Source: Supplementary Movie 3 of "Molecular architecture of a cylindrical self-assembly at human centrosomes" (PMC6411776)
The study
The authors examine how Cep63 and Cep152, two proteins of the pericentriolar material around centrioles, bind each other and what their complex does, using purified proteins, structural methods and human cultured cells.

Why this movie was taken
It follows a purified complex over time in vitro; there are no cells. Short fragments of the two human proteins, made in bacteria, were placed at 6 µM on a poly-L-lysine-coated glass-bottom dish at room temperature. Left panel: mCherry-Cep63 P1 (residues 424–541, red). Middle: mGFP-Cep152 M4d (residues 1205–1295, green). Right: merge. Both fragments are wild type. Imaging is SIM-TIRF, a super-resolution method that records only fluorescence close to the glass, reducing signal from protein in solution. The printed clock (h:mm:ss) counts from placing the protein on the glass and runs from 0:30:00 to 3:00:00. Scale bar 500 nm.

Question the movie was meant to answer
How does the distribution of the two proteins at the coated surface change over time, if at all, and how do the red and green signals compare in timing and position?

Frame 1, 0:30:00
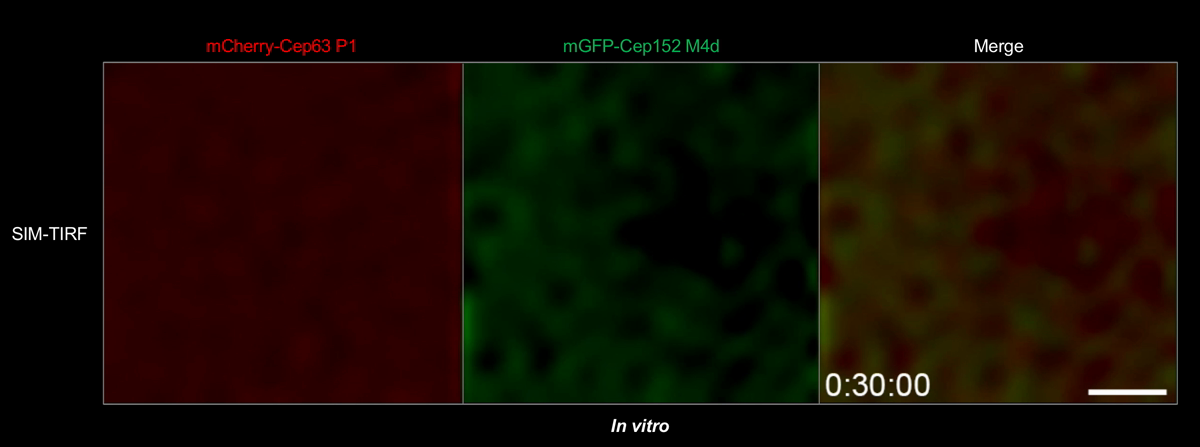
In human cells, Cep63 and Cep152 are largely coiled-coil proteins that encircle the centriole within the pericentriolar material. Other work shows that they depend on each other for robust localization there, and that Cep152 helps recruit Plk4, the kinase that triggers assembly of a new centriole. Here the centriole, the membranes and every other centrosomal partner are gone. Only two short fragments remain, Cep63 P1 and Cep152 M4d, each carrying a fluorescent tag. The experiment therefore asks whether these segments contain enough information to build a higher-order assembly. The poly-L-lysine, a positively charged coat, probably holds protein at the glass and raises its local concentration, but it offers no centriole-like template.

Thirty minutes after plating, the fragments have not formed a distinct shared structure here. Cep63 P1 is faint and nearly even, while Cep152 M4d forms a weak, uneven film with a depleted patch several hundred nanometres wide and one brighter spot at the field's edge that Cep63 does not clearly match. The fine mesh may be SIM reconstruction texture at this low signal, so I would not read it as a lattice. The two fragments may already be bound as small complexes, which this image cannot resolve.

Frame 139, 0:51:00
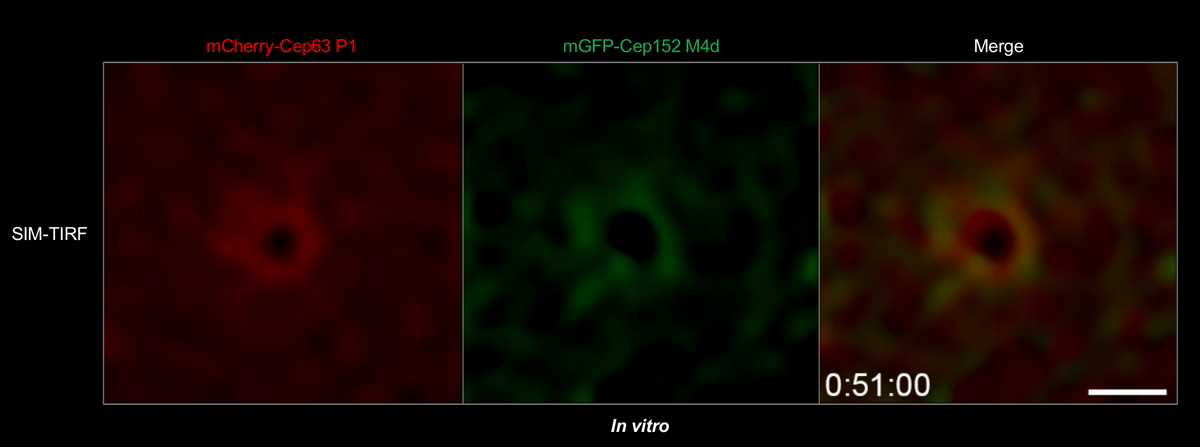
The two fragments have begun to organize into one shared ring-like assembly, with no centriole to template it. Cep63 P1 shows the first sign at about 0:36, a small dark core with a faint rim, and that rim then strengthens steadily in the same place. Cep152 M4d borders the site in broken patches from about 0:39 and closes into a thin, uneven surround by 0:48–0:51. Its overall signal is almost absent at 0:36 and fluctuates afterwards, so Cep63's lead in first appearance is tentative.

Cep152 leaves the wider hollow, which tightens from about 400 nm at 0:42 to about 350 nm here, against roughly 200 nm for Cep63, so Cep63 lines the inside and the two overlap farther out. A simple shift between channels would not produce this nesting. Other work describes the unit as an antiparallel bundle of two Cep63 and two Cep152 chains, set radially with Cep63's N-terminus inward and Cep152's outward [PMC10336005]. Both tags here precede the fragments, so the nesting fits that orientation. Probably such complexes are captured from solution or the surface film and bind one another laterally, although adsorption around a nonfluorescent particle remains possible.

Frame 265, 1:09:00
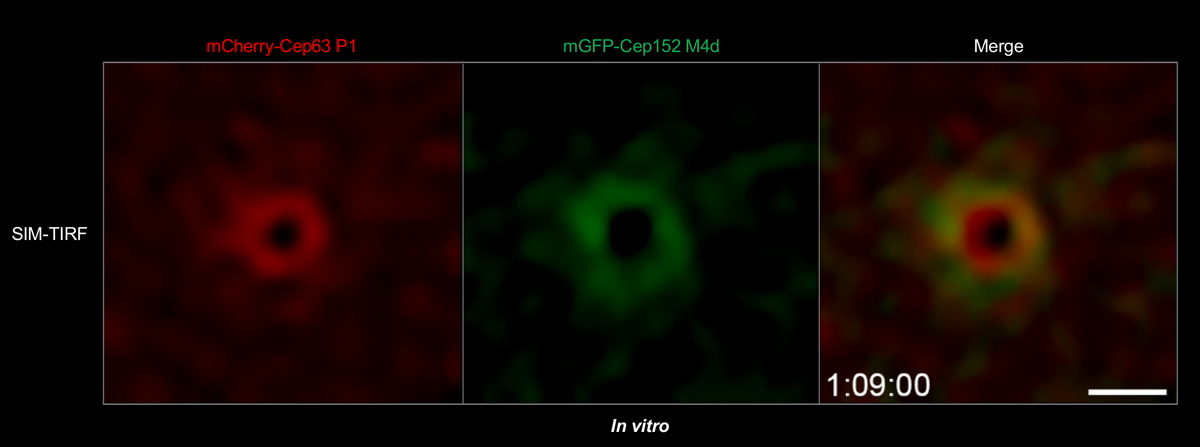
The Cep63–Cep152 assembly is growing denser without its hollow widening, and both fragments take part about equally. Measured above the surrounding film, each wall brightens by roughly 80–90% in these 18 minutes. Cep152 M4d already encloses the site at 0:54, and its thin surround then thickens and is brightest here, though still lopsided. Cep63 P1 strengthens in the same narrow inner rim, which is already close to nine-tenths as bright above the film as it needs to be for a well-defined ring. Cep152's hollow stays at roughly 300–350 nm, so the nesting has persisted through the growth, which makes a chance arrangement of patches less likely.

New complexes are probably adding to the existing wall and thickening its weak sectors. A fixed hollow could mean that each ring locks in its curvature early: in other work the diameters of such cylinders differ widely within one sample, so the subunits do not seem to dictate a single size [PMC7479937]. An unlabelled particle at the centre would also hold it constant. Cep152's outer projections change from frame to frame, so that periphery may be loosely bound protein; I would not call them growing arms. Some brightening could also come from the assembly settling closer to the glass.

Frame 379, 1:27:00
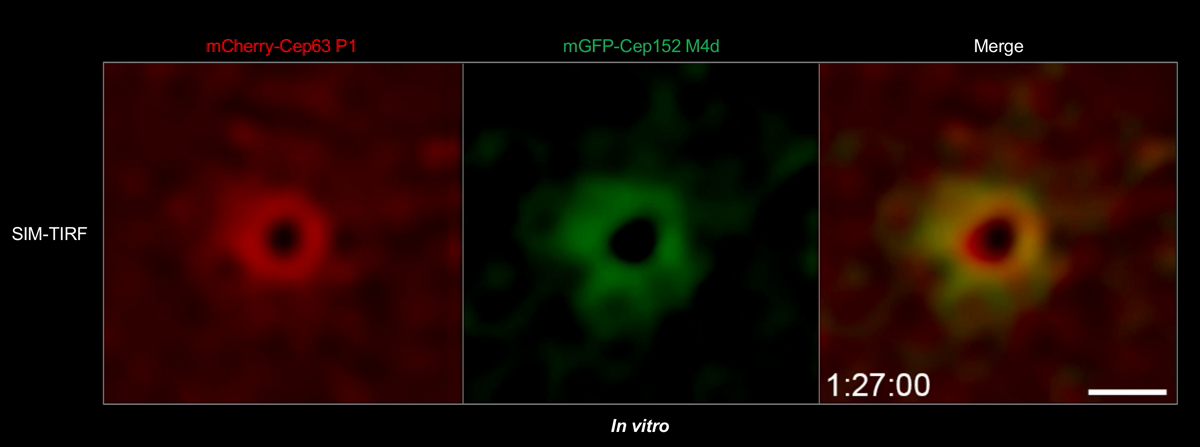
The Cep63–Cep152 assembly is consolidating, and the two fragments now part company in rate: Cep152 M4d's wall gains about a third in brightness above its film, Cep63 P1's only about a tenth. Cep63 forms a more even ring around the same roughly 200 nm core, and much of its apparent brightening at 1:24 is shared with the surrounding film. Cep152's continuous wall is denser, so the two fragments overlap more fully outside the Cep63-lined inner edge. Probably, bound complexes are filling vacant sites and gaining lateral contacts, which would make the wall sturdier, while the sites nearest the opening are already mostly taken by Cep63.

The Cep152 hollow stays near 300 nm but switches between round and oval within minutes, while Cep63's core stays round. Cep152's inner margin may therefore be less tightly packed or exchanging, though noise at weak signal could also reshape it. Its film rises at 1:18 and falls by 1:21, but the wall brightens and dims with it, so this is more likely a change in focus, illumination or image baseline than peripheral protein coming and going. A hidden particle remains possible.

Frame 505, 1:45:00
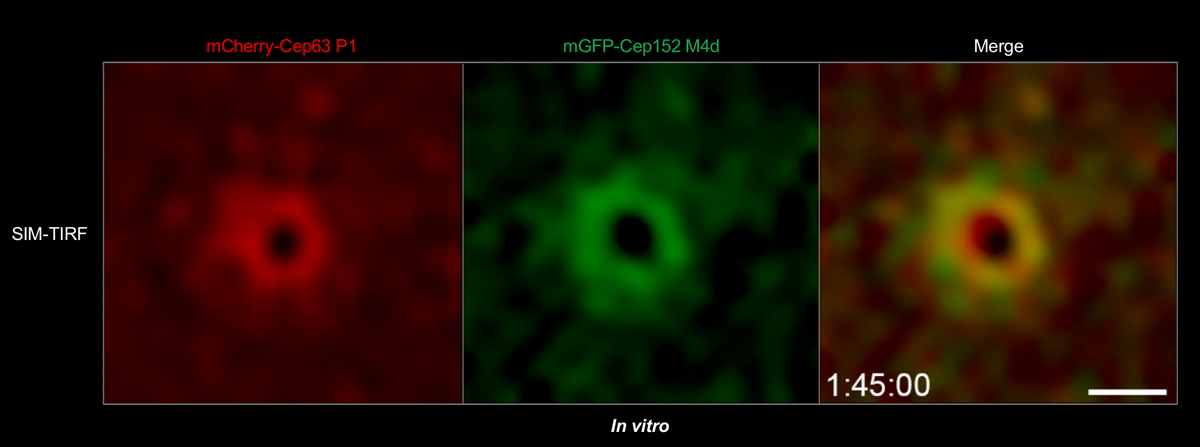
The Cep63–Cep152 assembly is maturing into a more regular and slightly thicker ring around an unchanged opening. Cep152 M4d's lopsided wall evens out by 1:33, and through 1:42 it encloses a nearly round hollow. Above the film it gains a little under a fifth in brightness. Cep63 P1 forms an almost concentric inner lining whose rim hardly brightens, although its outer edge spreads from about 650 to 710 nm across. Bound complexes are probably filling the thinner sectors and the outer face, perhaps with some exchange of weakly held protein, while the innermost Cep63 lining was laid down earlier.

By 1:45 Cep152 is brighter around the ring, but its surrounding film rises too, so not all of that gain is growth. Its hollow looks off-centre from Cep63's core at 1:45; the surrounding pattern in each channel shifts along with the opening by about 20 nm from one time point to the next, so much of this is image movement rather than remodelling. A constant core still fits either a curvature fixed early or a hidden particle.

A second small spot carrying both fragments, about 0.9 µm from the ring's centre, becomes distinct during this interval. It shows no hollow and could be a later, smaller assembly or a simple aggregate.

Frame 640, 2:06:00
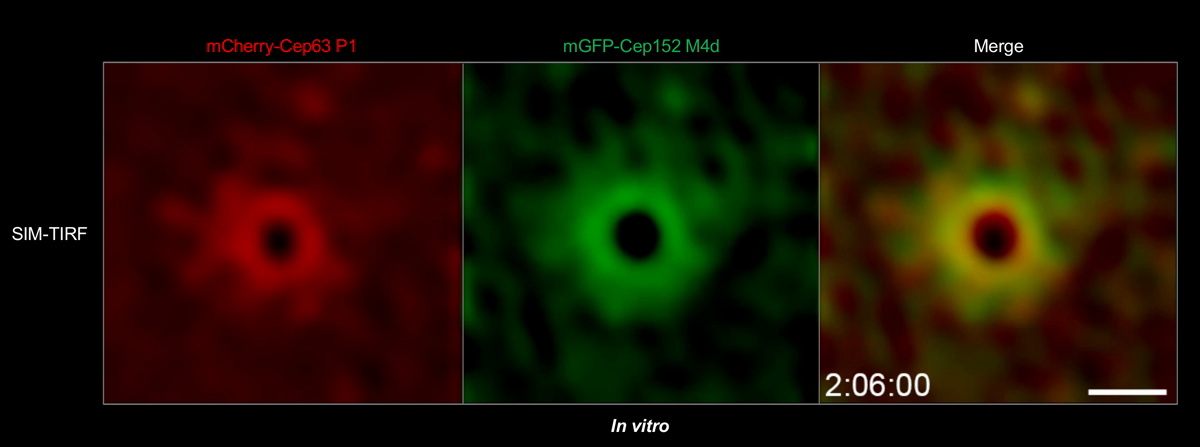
The two fragments of the Cep63–Cep152 assembly now behave differently: Cep63 P1 has levelled off, while Cep152 M4d keeps accumulating in the wall. Above the surrounding film Cep152 gains about 20–25% in 21 minutes and becomes a broader, more even band by 2:06, around a hollow still near 300 nm. Cep63's rim does not brighten and its core stays a little over 200 nm. The hollow is round now but was oval at 2:03, so its apparent margin still fluctuates.

The surrounding Cep152 signal drops sharply at 1:48, but the wall dims by a similar amount, so this is probably a baseline change and not loss of peripheral protein. Ragged projections at 2:03 leave the dense wall intact. Probably the innermost sites are occupied, and further Cep152 settles on the outer side. If the fragments arrive as complexes with equal numbers of each, Cep63 should rise too, so either extra Cep152 binds or loss of mCherry fluorescence hides new Cep63.

In cells, Cep63 and Cep152 N-termini ring the centriole at about 230 and 350 nm across [PMC10336005]. The bright bands here are wider, about 450 and 550 nm, so this ring shares the order of layers but not the cellular size. A hidden particle is still not excluded.

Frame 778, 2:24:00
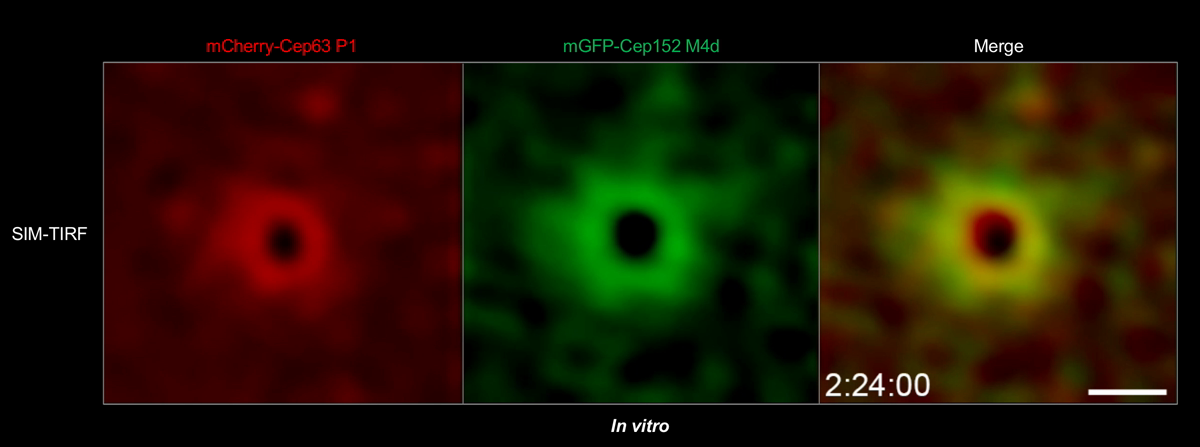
Cep152 M4d is still accumulating in the assembly, though more slowly: above its film the wall gains a little over 10% in these 18 minutes, about half the previous rate. Its outline looks clumped at 2:12, even at 2:15, ragged at 2:21 and broad and smooth again at 2:24, so those outlines are not stages of growth; the gain shows only as a trend across time points. Cep63 P1 stays level in a narrower ring with a core just over 200 nm. The Cep63 image at 2:12 repeats that of 2:09, so it adds no evidence there.

Probably the sites that Cep63 occupies near the glass are filled, while Cep152 continues to be held in the outer wall, with some exchange. At centrioles in cells, Cep152 replaces about half of itself within 30 minutes [PMC10336005], so turnover on this timescale is plausible. TIRF sees only the base, so complexes could also be adding above it unseen.

Cep152's hollow again varies in shape and in how well it centres on Cep63's core. The film around it shifts with it, so the poor centring is mostly image movement, and the shape changes could be reconstruction noise. The nesting persists, although poorer resolution at mCherry's longer wavelength may make Cep63's opening look smaller than it is.

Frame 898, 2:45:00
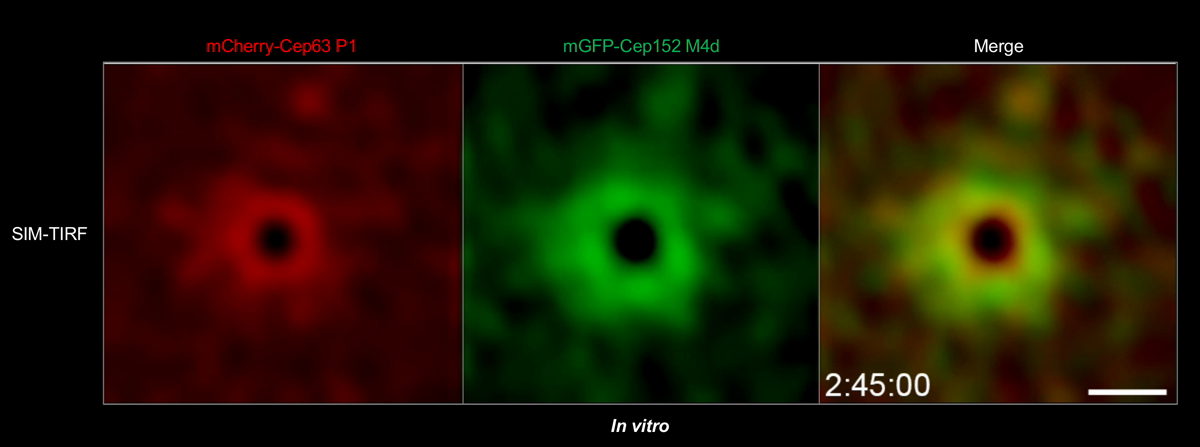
The Cep63–Cep152 assembly is nearing a plateau: the peak brightness of Cep152 M4d's wall, measured above its film, no longer rises, nearly two hours after the ring became recognizable. What still changes is its breadth. The band's outer edge moves from roughly 930 to nearly 1,000 nm across, so the total Cep152 in the ring grows by only about 6%. The wall looks ragged at 2:30 and 2:36, then broad and bright at 2:39 and 2:45, but the film brightens at the same times, so those swings are not growth in themselves. Probably the dense part of the wall is filled and late Cep152 settles sparsely on the outside.

The hollow narrows slightly at 2:39 but returns to about 300 nm by 2:45, where it is round and nearly concentric with Cep63's narrower core. The nesting therefore outlasts each fluctuation, as expected if lateral contacts hold a stable wall.

Cep63 P1 looks slightly dimmer, but the film dims with it and the ring's own loss is only a few percent. Slight mCherry bleaching, a baseline change or a small real loss would all fit, so Cep152's relative gain need not mean a changed subunit ratio. The steady opening still cannot distinguish curvature fixed early from a hidden particle.

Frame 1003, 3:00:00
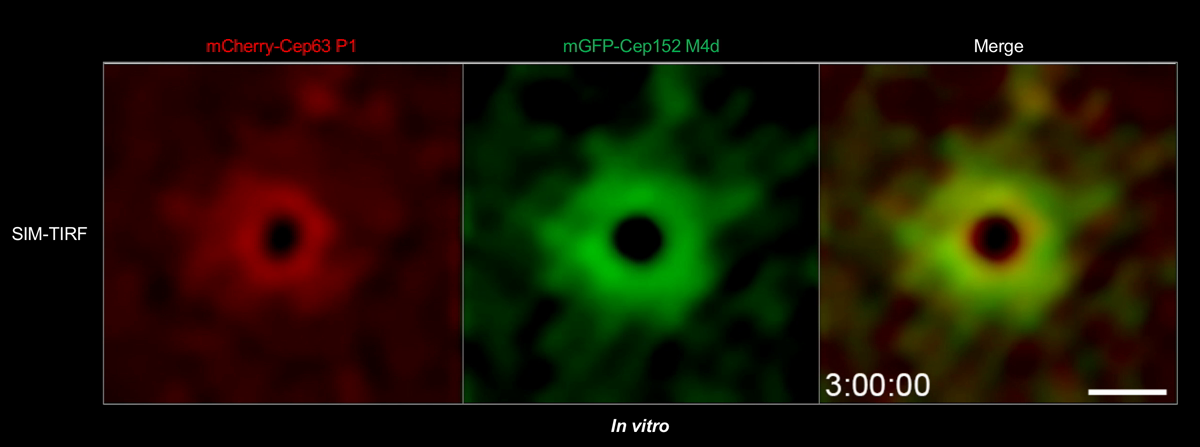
The Cep63–Cep152 assembly ends the recording close to a plateau: one nested ring has kept its place and opening for about two hours, while its outer Cep152 M4d band has broadened from roughly 800 to 1,000 nm across. In these last 15 minutes any further Cep152 gain is around 6%, close to the scatter between time points. Cep152's hollow is blurred and smaller at 2:48, oval at 2:51, teardrop-shaped at 2:57 and round again at 3:00, so these shapes show no lasting remodelling. Cep63 P1 still lines the inside; its core looks slightly oval and a little wider, near 240–250 nm, in the last two images.

By 2:57–3:00 the Cep63 film has dimmed, but the ring has dimmed by the same amount, leaving its contrast above the film unchanged. This sudden shared drop suits a change in image baseline or focus better than slow bleaching, and gives no evidence that the ring holds its protein more firmly.

The fragments therefore assembled together without a centriole or other centrosomal proteins, with Cep63 innermost and Cep152 overlapping it farther out. One ring, without either fragment alone, cannot show that both are required or exclude a hidden particle.

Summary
In cells, Cep63 and Cep152 encircle the centriole, and other work links Cep152 to recruitment of Plk4, which starts centriole duplication. Here two short fragments assembled on coated glass without a centriole. At 0:30 they formed only a weak, uneven film. Cep63 P1 outlined a small core from about 0:36. Cep152 M4d bordered it in patches from 0:39, closed into a thin surround by 0:48–0:54 and became more even by 1:33. Cep63 lined the inside, with its core a little over 200 nm, while Cep152 left a hollow near 300–350 nm and overlapped Cep63 farther out.

Probably bound complexes added to the wall through lateral contacts. Both walls grew together until about 1:09. Cep63 then slowed and was level from about 1:45, whereas total Cep152 in the ring rose by more than half between 1:45 and 3:00 as its band broadened from roughly 880 to 1,000 nm. That gain slowed steadily, and the peak of the Cep152 wall changed little after about 2:24. The opening stayed nearly constant.

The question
The distribution clearly changes: a film without distinct structure (0:30) becomes one shared ring (recognizable by 0:51, denser at 1:09 and 1:45) that persists to 3:00. The two signals develop at the same place but not in step. Cep63 reaches half its final ring signal at about 0:51–0:57, Cep152 at about 1:15–1:25. Cep63's lead in first appearance, a few minutes, is tentative; its earlier levelling is clear. Cep63 also reaches farther inward, best seen as the inner rim in the merges at 1:09, 2:24 and 3:00.

The movie answers change and relative position clearly for this ring. It shows the timing difference but not its cause: extra Cep152 may bind outside, or loss of mCherry signal may mask added Cep63. Cep63's outer edge hardly moves after 2:06 while Cep152's does, which favours outer Cep152, with low confidence. The ring is not a lone oddity: the paper's Supplementary Movie 1 shows many two-protein rings of differing diameter in one field, and Supplementary Movie 2 shows two as hollow cylinders. This recording alone cannot show whether both fragments are required or whether a hidden particle seeded it.

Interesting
The opening stays nearly constant while the Cep152 band broadens outward. A curvature locked in early may set it, or an unlabelled particle may. Other work finds widely varying diameters within one sample, and far fewer or incomplete cylinders when the Cep152 coiled coil is shortened or mutated [PMC10336005]; so particles alone are not enough, and the subunits do not fix one size. Confidence is high for the constant opening, low for its cause. Electron microscopy of the same rings would help.

The ring forms at the margin of a Cep152-poor patch already present at 0:30. In Supplementary Movie 1 many rings also sit beside dark patches, there poor in both proteins. An uneven coat or particle may favour assembly there, or rings may draw protein from their surroundings, although here the patch came first. Confidence is moderate for the association, low for the cause. Imaging the bare surface first, then mapping many rings against it, would test this.

A small spot about 0.9 µm from the ring's centre becomes distinct in both fragments between about 1:24 and 1:45 and persists to 3:00, yet shows no hollow. It could be a later or stalled assembly, a cluster too small to resolve, or an aggregate. Confidence is high that it is shared, low on its identity. Longer recordings, concentration series and photobleaching recovery, comparing exchange in spots and rings, could distinguish these.

